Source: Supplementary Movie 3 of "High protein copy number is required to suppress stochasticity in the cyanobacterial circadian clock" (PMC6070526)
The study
The authors engineered the cyanobacterium Synechococcus elongatus PCC 7942 so that the amounts of its clock proteins KaiA, KaiB and KaiC can be set from outside. The native kai genes are replaced by copies carrying a theophylline-inducible riboswitch, and kaiA is also under an IPTG-inducible promoter. They study timing of the clock in single cells at different Kai protein levels.

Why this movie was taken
It is one of a set comparing wild type with the tunable strain at three theophylline doses (370, 92 and 23 µM). This is the middle dose, 92 µM theophylline with 1 µM IPTG. Yellow is EYFP-SsrA expressed from the circadian kaiBC promoter, a reporter of clock state. Cells had two 12 h light/12 h dark cycles beforehand, then were filmed under agar in constant light at 30 °C. Single panel, one frame per hour, clock printed from 0 to 159 h. Scale bar 5 µm.

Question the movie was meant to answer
How does reporter brightness change over time in individual cells at this Kai level, and how do cells compare with one another?

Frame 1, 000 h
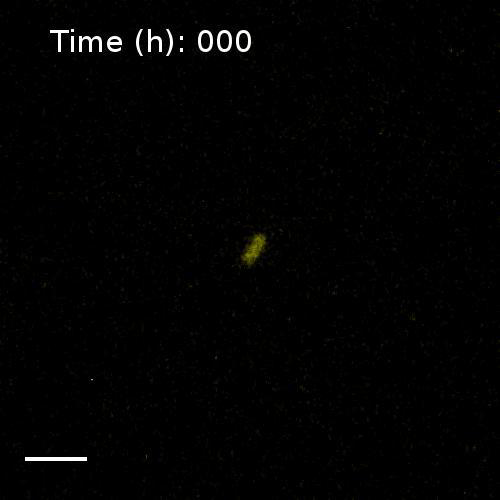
A single *Synechococcus* founder cell, about 3 µm long, is starting free run in constant light with its kaiBC promoter at least modestly active, since EYFP-SsrA already shines clearly above background. The signal fills the rod fairly evenly, as expected for a soluble cytoplasmic protein.

In this species, KaiA drives KaiC to phosphorylate itself over the subjective day. Phosphorylated KaiC then recruits KaiB, the complex traps KaiA, and KaiC dephosphorylates through the night. SasA and CikA relay this cycle to the transcription factor RpaA, so kaiBC transcription normally peaks around subjective dusk. The SsrA tag sends EYFP to proteases, so brightness should follow recent promoter activity rather than accumulated protein.

Here theophylline sets Kai translation at an intermediate dose, putting the amount of clock protein under outside control. With fewer Kai molecules, random differences in synthesis and in sharing at division could plausibly make each cell's timing drift; in vesicles holding the purified Kai clock, fidelity falls as protein level falls (PMC12280161). The light/dark cycles should have set a common starting phase, and constant light now removes that cue, so descendants must keep time themselves. One frame cannot show whether the reporter is rising or falling, and with one cell there is no synchrony yet to judge.

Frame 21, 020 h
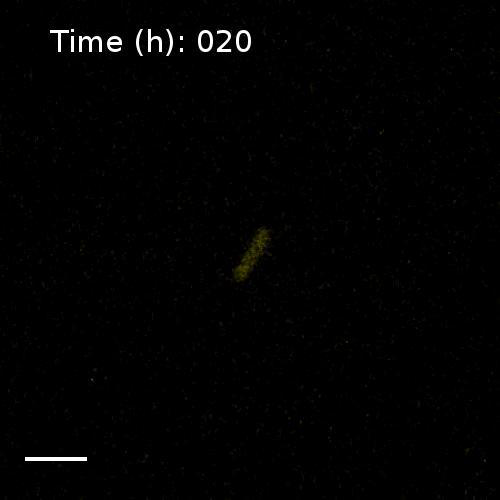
The founder's kaiBC promoter has probably passed a peak and is now turned down. EYFP-SsrA holds steady or rises slightly to its brightest at about 5–10 h, then falls from 11 h to less than half its peak by 18–20 h. Underneath, KaiC has probably moved from phosphorylation into its KaiB-bound, dephosphorylating phase, so less RpaA is active and new EYFP no longer replaces what proteases remove.

The cell meanwhile grows from about 3 to 5 µm without a clear division, so dilution must contribute to the fading. Yet the signal held up while the rod was already lengthening, which means synthesis initially kept pace and later fell behind. Steady photobleaching would not readily explain that delayed fall.

The timing suits a dusk-like peak if filming began near subjective dawn, but a single rise and fall is not yet a rhythm. Recovery over the next half-day would show that the clock is cycling at this Kai dose.

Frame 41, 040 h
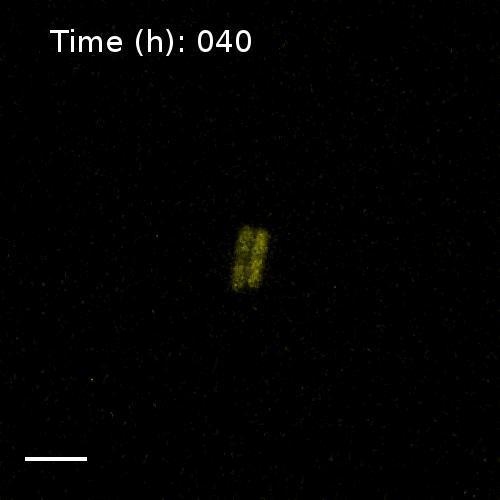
The clock has turned the kaiBC promoter back on after a trough, but the founder's two daughters are already well out of step: one has passed its second peak while the other is still rising. EYFP-SsrA stays dim from 20 to about 30 h. The founder divides between 23 and 27 h, and the daughters slide alongside each other as they grow from roughly 2.5–3 to 5 µm. One sister brightens from 30 h, peaks at 36–37 h near the founder's earlier maximum, and is fading by 39–40 h. The other stays near trough until 37 h and only then climbs. Since growth dilutes EYFP, each rise must mean faster synthesis, probably because rephosphorylating KaiC has restored active RpaA.

The near match at 40 h is a crossing of a falling and a rising cell, not a catching up. That favours a shift in phase over a fixed difference in promoter output or focus. Unequal Kai inheritance or noisy synthesis soon after division could have set the two clocks several hours apart.

Recovery came later than the half-day I suggested. The early sister's cycle, from a peak near 8 h to 36–37 h, lasted about 29 h, and the late sister's will be longer still.

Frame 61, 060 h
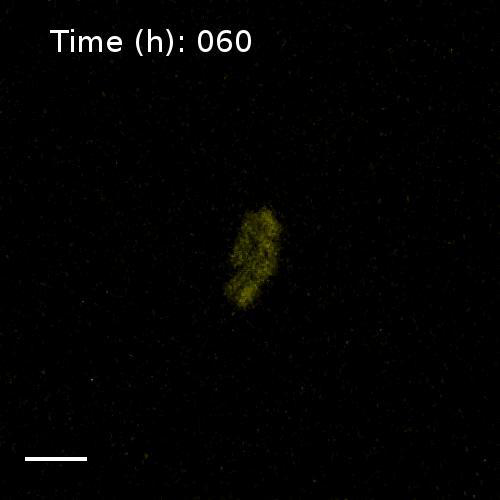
The late sister's descendants have now gone through their second kaiBC peak, about 8 h after the early sister's, and the early pair is already starting a third rise. Both sisters divide between 40 and 43 h. The early pair keeps fading and is near trough by about 50 h, while the late pair brightens to a peak at 43–46 h and fades to trough near 57–58 h. KaiC has probably moved through KaiB-bound dephosphorylation in each branch in turn, lowering active RpaA while proteolysis and growth clear the reporter.

The sister that brightened first also turned down first, its daughters being the dimmer pair from 43 h. That reversal favours a phase offset over a fixed difference in promoter strength or focus. Both pairs had the same division window, so dilution alone cannot explain it. From 58 h the early pair's flank recovers first. The four cells are dividing again at about 57–60 h, as the file buckles.

The two branches took different times from the founder's peak near 8 h: about 29 h in the early one and about 37 h in the late one. Most of the gap therefore arose within a single cycle after the founder divided.

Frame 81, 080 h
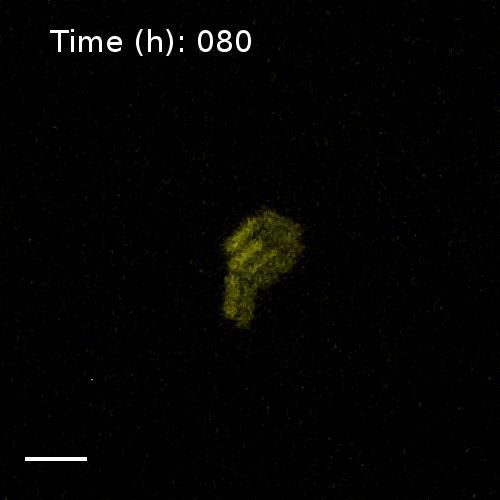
The colony has completed a third kaiBC peak as two out-of-step groups, and the promoter is now being turned down in both. From 61 to 67 h, EYFP-SsrA climbs in cells along one flank, and in the tail cell on that side, while their neighbours stay dim. By 70 h the neighbours have nearly caught up, and by 77 h the order has reversed: the first group has faded and the second is still bright, dimming by 80 h. About eight cells are present from roughly 62 h, four in each group.

The reversal has now recurred a cycle later, so the offset is probably a clock phase inherited within each sister's branch. The tail makes the case well: it holds one cell of each group side by side, and they peak about 6 h apart. Each cell probably passes its Kai phosphorylation state to its daughters through the shared cytoplasm.

The early cells peak near 67–68 h and the late ones at 73–76 h. That gap of about 7 h is close to the 8 h seen a cycle earlier, so the branches held their offset, with no sign that touching cells pull each other into step. Both latest cycles lasted about 30 h.

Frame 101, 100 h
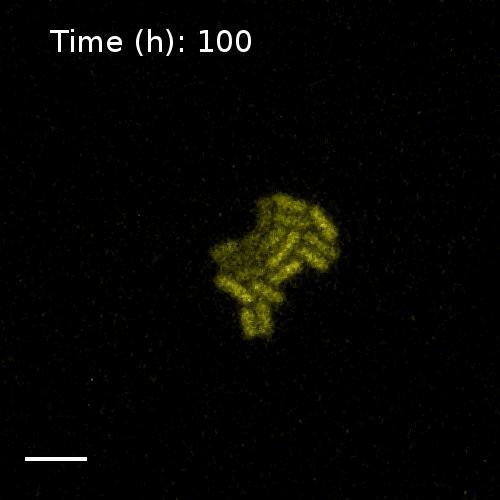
The colony has passed through its third trough and entered a fourth kaiBC rise, again led by the early branch. EYFP-SsrA is low almost everywhere at 87 h, then climbs from 89–90 h on the flank that had faded first by 77–80 h. The brightest cell there peaks at about 95–97 h, some 29 h after that group's last peak, and is dimmer by 100 h, while the opposite flank stays dim. This supports an inherited phase offset and a cycle near 30 h at this Kai dose.

The tail follows its mixed ancestry. The cells on the side that had faded early rise from 90 h and peak near 96–98 h with the leading flank. Those on the side that had stayed bright to 80 h begin only at about 95–97 h and are still climbing at 100 h. Even so, they are ahead of the opposite flank, so phases are starting to spread within the late branch too. Kai synthesis noise or uneven sharing could cause that, though ancestry is harder to follow inside the colony as divisions bring it to roughly 14–16 cells.

Individual peaks show no clear damping, so the clocks probably keep cycling strongly while drifting apart. The dim flank should brighten next if it is merely late.

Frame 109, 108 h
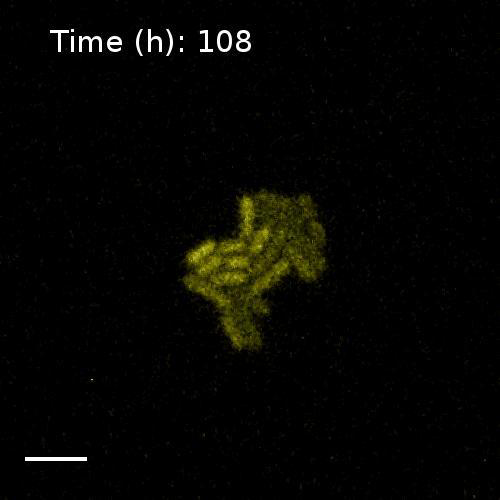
The late flank has now taken its turn, so it was delayed rather than arrhythmic. The leading flank turns its kaiBC promoter down, with EYFP-SsrA fading from about 99 h in its first cells to near-trough by 107–108 h, while some rods toward the centre peak as late as 101–105 h. The opposite flank brightens cell by cell from about 100 h and is the brightest part of the colony by 108 h. In the tail, the early-branch cells go dark first. The late-branch ones peak at 102–103 h, about 30 h after that side's last peak and 5–6 h ahead of the late flank.

The flanks' peaks are now about 11 h apart, against roughly 7 h a cycle earlier, and the late flank has taken at least 33 h since its last peak. Kai noise at this dose has probably let the clocks drift further apart.

One rod against the leading flank brightens while its touching neighbours go dark. It is probably a displaced member of the late branch: a late rod spanned this margin at 80 h, was split by a bend in the colony at about 87 h, and both parts now rise together from 100–101 h. The rod thus seems to have kept its kin's phase among out-of-phase neighbours, which argues for inheritance and against coupling. Averaged over the colony, these opposing changes would partly cancel, making strong single-cell rhythms look damped.

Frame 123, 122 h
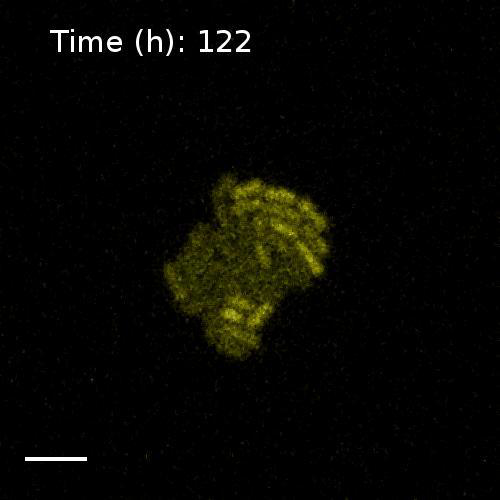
The leading flank has begun its fifth kaiBC rise just as the late flank finishes its fourth, so the two groups are now close to antiphase. The late cells peak around 107–110 h, some 34–35 h after their last peak, and their EYFP-SsrA fades through 113 h to near-trough by 117–120 h. The leading flank starts up at 115–117 h, first in two rods lying end to end toward its lower outer corner, and is strongly bright by 122 h, about 27 h after its previous upturn. The branches may therefore be running at different speeds as well as phases, probably through differing Kai levels, though one cycle each is thin evidence.

The uniformly dim colony near 117 h is not resynchrony: one group is still falling as the other starts to rise.

The lone edge rod stays bright until about 113–115 h, then darkens as its touching neighbours light up. It rises and falls with the late flank, as a displaced member of that branch should. The tail is splitting too: cells near its base, probably from its early-branch side, are bright by 120 h, ahead of those at its tip. At the late flank's outer corner an edge cell is just distinguishable from its dark flank-mates by 121–122 h.

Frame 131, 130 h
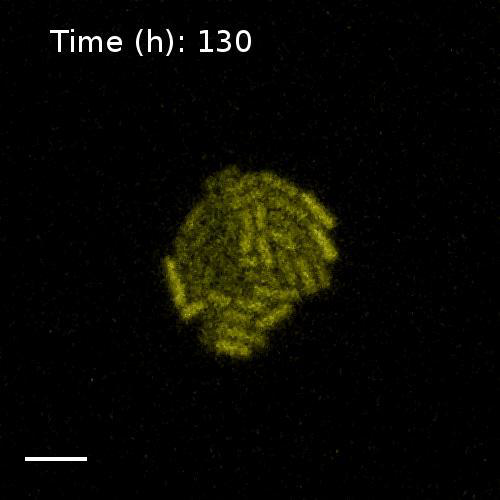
The leading flank has reached its fifth kaiBC peak and its clocks are turning the promoter down again, but not together. EYFP-SsrA is strongest across this flank at about 122–128 h, some 28 h after its last peak. The end-to-end rods that lit up first, at 116–118 h, are also the first to fade, by 124–127 h. Cells nearest the top follow at 127–129 h, while outer-edge cells stay bright at 130 h and cells toward the colony centre are still rising. First on is thus first off, as expected for shifted clocks of similar cycle length.

The tail shows the same spread: base cells lead until about 125 h, tip cells catch up by 126–127 h, and by 130 h the tip is brighter. This order fits a delay of several hours better than a fixed difference in output.

Most of the late flank remains dim, yet the corner edge cell strengthens from its first hint at 121 h to a peak near 128–129 h, with a smaller neighbour following. They probably descend from the late-branch rod beside the tail that peaked at 102–103 h, ahead of the flank. If so, that line has run about 26 h and moved further from its kin, so "two groups near antiphase" was too simple. Noisy Kai supply is probably spreading phase within branches. The more even colony at 130 h reflects overlapping rises and falls, not resynchrony.

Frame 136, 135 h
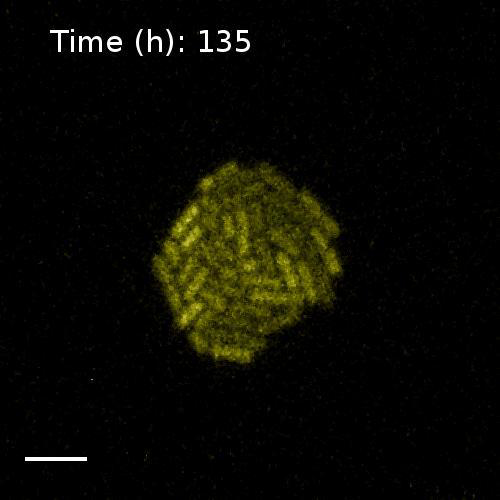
The late flank is switching its kaiBC promoter back on, about 29–30 h after its previous upturn at 100–103 h. Its cells are dim at 130 h, then brighten individually from about 131–132 h, with two near the upper edge among the brightest in the colony by 135 h. This weakens my suggestion that this branch runs persistently slower: its 34–35 h cycle was followed by a shorter one, as expected if noisy Kai supply makes cycle length fluctuate.

The early edge cell fades while these flank-mates rise, and its smaller neighbour peaks near 134 h. Cells in contact are thus still at different phases, with no sign of coupling.

The leading flank finishes its fifth peak in sequence: its outer-edge cells, which peaked at 128–129 h, are fading at 134–135 h but not yet at trough, while some cells farther inside stay bright. In the tail, base cells dim first and the tip peaks near 132 h, about 9 h after the base, preserving their earlier order. KaiC is probably rephosphorylating on one flank while it dephosphorylates on the other.

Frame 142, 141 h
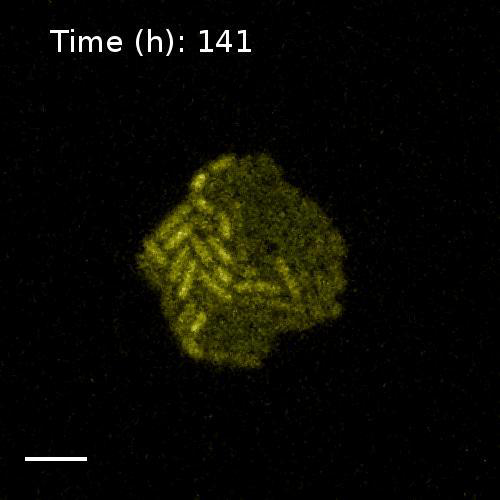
The two flanks have separated into nearly opposite clock states: the late flank reaches its fifth kaiBC peak as the leading flank approaches its trough. In the late flank, EYFP-SsrA is strongest in upper-edge cells at about 137–138 h, then eases there while cells farther inside and at the top stay at or near their peak until about 140 h. The top cells probably descend from the lone rod that once stood against the leading flank; if so, they have kept the late branch's phase for another cycle.

The upper-edge cells peak roughly 28–29 h after the flank's last peak. Counting from the founder, this branch's cycles have lasted about 37, 30, 34 and 28–29 h. That looks like fluctuation rather than a constant slow rate, although the leading branch has been steadier at about 28–31 h.

The leading flank dims almost throughout by 139–141 h, so a fairly sharp border now divides the colony. This probably follows ancestry, with KaiC phosphorylated on one side and largely dephosphorylated on the other.

Two rods near the centre remain bright among dark neighbours, fading only slowly; they may be late leading-flank cells or displaced late-branch cells. The tail tip has faded toward its base, completing its delayed fall. If the leading flank keeps time, its next upturn should come around 143–145 h.

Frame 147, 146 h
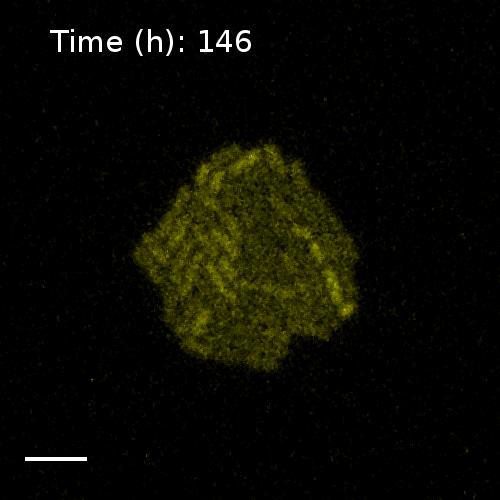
The leading flank begins its sixth kaiBC rise on schedule, but only a few of its clocks have restarted. EYFP-SsrA first strengthens near the flank's lower outer corner at about 143 h. By 146 h a file of cells running up from there is the brightest part of the colony, while most flank-mates stay dim. The upturn comes about 28 h after the last at 115-117 h, so this branch has roughly held its period. Cells lying end to end are probably recent sisters or cousins that inherited similar Kai phosphorylation states, which would explain why they rise nearly together.

The late flank meanwhile turns its promoter down: its rods fade steadily from 142 h but are not yet at trough by 146 h. At the top, a rod brightens at 145-146 h beside a fading edge cell, another phase difference between close neighbours.

The two central rods sink almost to their neighbours' level by 145-146 h, so they were cycling with an intermediate phase. The border between the flanks blurs because the branches are crossing in opposite directions, not because they are synchronizing.

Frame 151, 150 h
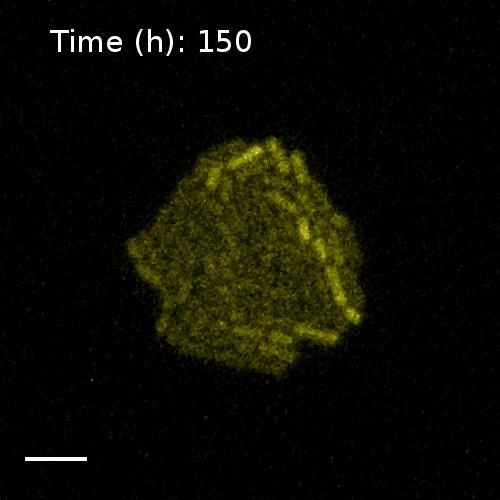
The two branches have swapped again: the late flank's clocks shut their kaiBC promoters down toward trough while the leading flank's sixth rise spreads. EYFP-SsrA in the late flank sinks through 147–148 h to a nearly uniform low by 149–150 h, about 12 h after its first cells peaked, presumably as KaiC dephosphorylates and proteolysis and growth clear the reporter.

The leading file stays bright and extends upward as the next rods join from 147 h. Cells beside the lower notch, probably part of the tail, follow from about 147–148 h, and a few rods outside the file begin rising by 150 h. At the top, the rod that looked isolated at 146 h strengthens with several neighbours, so it was the first of a local group.

At the late flank's outer corner, edge cells brighten slightly at 149–150 h. That is roughly 28 h after an edge cell there began its early rise at 121 h, so they may be its descendants, a full cycle on. Active cells lie mostly near the margin, but the file's dimmer outer neighbours argue against edge position alone setting phase.

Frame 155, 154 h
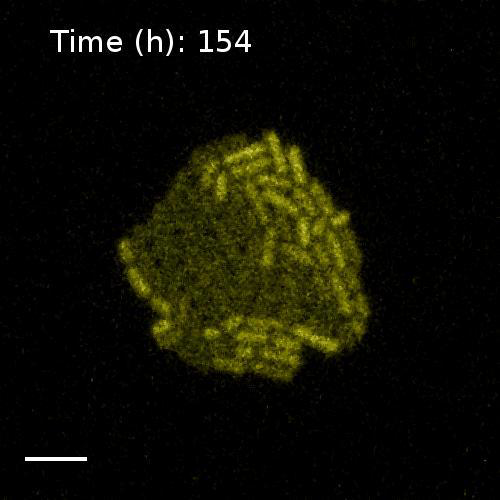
The leading flank's sixth kaiBC peak is now spreading from the early file to its neighbours, while the first cells to switch on begin to switch off. EYFP-SsrA in the file's lower rods is strong until about 152 h and weaker by 153-154 h. Its dimmer outer neighbours and rods farther inside, including one near the centre, brighten from 152 h. Those neighbours were therefore late, and the spread probably reflects scattered phases rather than a signal passing between cells, though timing alone cannot exclude one. The top group and the tail also fill in rod by rod, with the tail's notch cells leading.

At the late flank's outer corner, the faint rise becomes a bright row of edge cells by 153-154 h, strengthening the case that they descend from the earlier edge cell and inherited its phase. Touching cells inside remain at trough; with their last upturn near 132 h and cycles of about 29 h, they would not be due until around 160 h.

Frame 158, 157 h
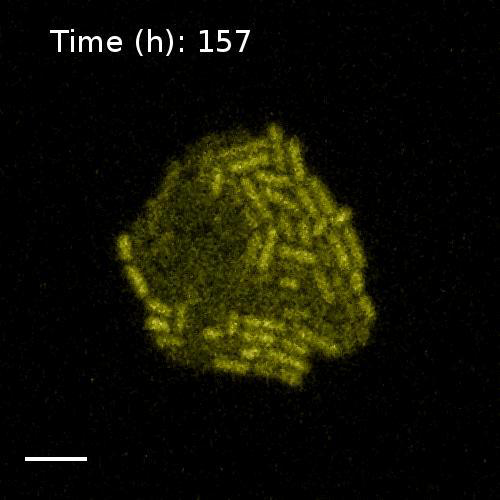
The leading flank is still recruiting late clocks into its sixth kaiBC peak while earlier ones turn down. EYFP-SsrA strengthens in paired rods near the colony centre and in a rod crossing beside them, and by 156-157 h in a small rod between dim neighbours. That isolated start favours independent phases over an advancing signal. The notch rod weakens by 157 h, and several top rods also fade slightly. If all these cells belong to one branch, its upturns now span about 12-14 h, nearly half a cycle, consistent with noisy Kai supply accumulating timing error.

The tail brightens further, rod by rod. At the late flank's outer corner, the edge row stays bright and a few adjacent rods join, including one just inside, so this early phase is not confined to the margin.

Rods on the late flank's upper edge brighten faintly at 156-157 h, possibly beginning its sixth rise. Upper-edge cells also led last time; the interior remains at trough.

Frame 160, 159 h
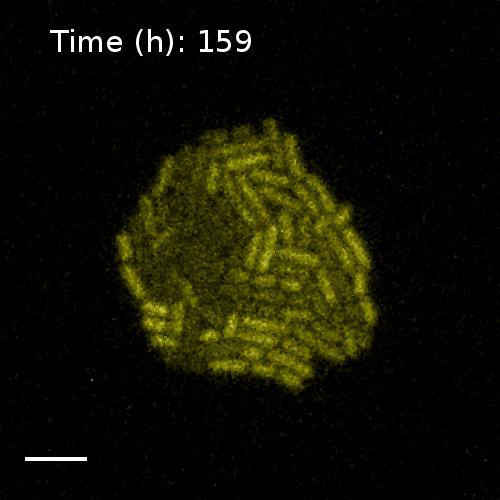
The late flank now begins its sixth kaiBC rise, led again by its upper edge. The rods that were faint at 157 h are distinct by 158–159 h, and a few just inside join them. This is about 26–27 h after the upturn near 132 h and close to when they were due, so these clocks kept time through the trough. The flank's interior is still dark, with KaiC there probably still largely dephosphorylated.

In the leading branch, late cells keep switching on. The dimmer rod of the central pair nearly matches its partner by 158–159 h, and several short rods below brighten, while cells beside the notch fade. At the outer corner, another inner rod rises next to the bright row.

One founder's clock has thus become many strongly cycling clocks at scattered phases. Cycles mostly ran near 28–31 h, but a few in the late branch stretched to 34–37 h, and those long cycles account for much of the separation. I saw no sign of touching cells pulling together. Noisy Kai supply remains a likely cause, but blaming the dose requires the wild-type and other-dose movies.

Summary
In *S. elongatus*, KaiA promotes KaiC phosphorylation, then KaiB binding sequesters KaiA and KaiC dephosphorylates. SasA and CikA relay this cycle to RpaA, which drives kaiBC transcription. Because proteolysis and growth clear EYFP-SsrA, its brightness follows recent promoter activity; Kai phosphorylation itself was not seen.

The founder's promoter peaked at about 5–10 h and was near trough by 20 h. The cell divided at 23–27 h, and its daughters were already about 8 h apart at their second peak: 36–37 h in the early one, 43–46 h in the late one. The early branch then peaked near 67–68, 95–98 and 122–129 h and began a sixth rise from 143 h. The late branch peaked near 73–76, 102–110 and 137–140 h, apart from an early corner line that peaked near 129 h. The gap stayed about 7 h at the third peak, then grew to about 11 h and to near antiphase by 120 h, while phases also spread within each branch. At 159 h late cells of the early branch were still switching on, the late branch's upper edge was starting its sixth rise, and its interior was dark. Cycles ran mostly 26–31 h, with two of 34–37 h in the late branch, and bright peaks persisted to the end.

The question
Reporter brightness rises and falls repeatedly, with five or six peaks along a line of descent and no obvious damping. Cells lose synchrony, partly in one early step: sisters differ by about 8 h within a cycle of the founder's division. Further drift follows, and nearly opposite states coexist at 120–122 and 139–141 h. The movie answers clearly that single cells oscillate and drift apart. It answers only partly how precise they are, because crowding hides later lineages and there is one founder.

The companion movies help with cause. The wild-type colony and the tunable strain at 370 µM pulse almost in unison, about every 24.5 and 25 h. At 23 µM, bright and dark cells already mix by 48–60 h, and the colony average flattens. Loss of synchrony therefore goes with lower Kai supply, though each condition is one colony and Kai amounts were not imaged. In vesicles holding the purified Kai clock, fidelity also falls at lower protein levels (PMC12280161).

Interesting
1. Phase appears heritable. In the tail, one cell of each branch lay side by side and kept its branch's order over the third and fourth peaks. A late rod probably stranded against the early flank at about 87 h still rose with its kin at 100–108 h. The early flank's first rods at 116–118 h were also first to fade, and a file near the same corner led again at 143 h. I am fairly confident. Tracking lineages and measuring phase correlation against relatedness and distance would separate ancestry from position.

2. Edge cells often rise ahead of the interior. The late flank's outer corner brightened early from about 121 and 149 h, and its upper edge led at 132 and 157 h. The corner's 28 h repeat suggests inheritance rather than a local cue, but confidence is low; dim outer rods also lagged at 146–150 h. Microfluidic channels with uniform medium, or many colonies scored by margin distance, would test this.

3. Drift came in steps. The late branch's cycles lasted about 37, 30, 34 and 28–29 h, against about 28–31 h in the early branch. Occasional long cycles, perhaps after a poor share of Kai at division, may contribute more than a constant difference in speed. Confidence is low with one founder. Many founders carrying tagged KaiC would show whether long cycles follow low Kai.

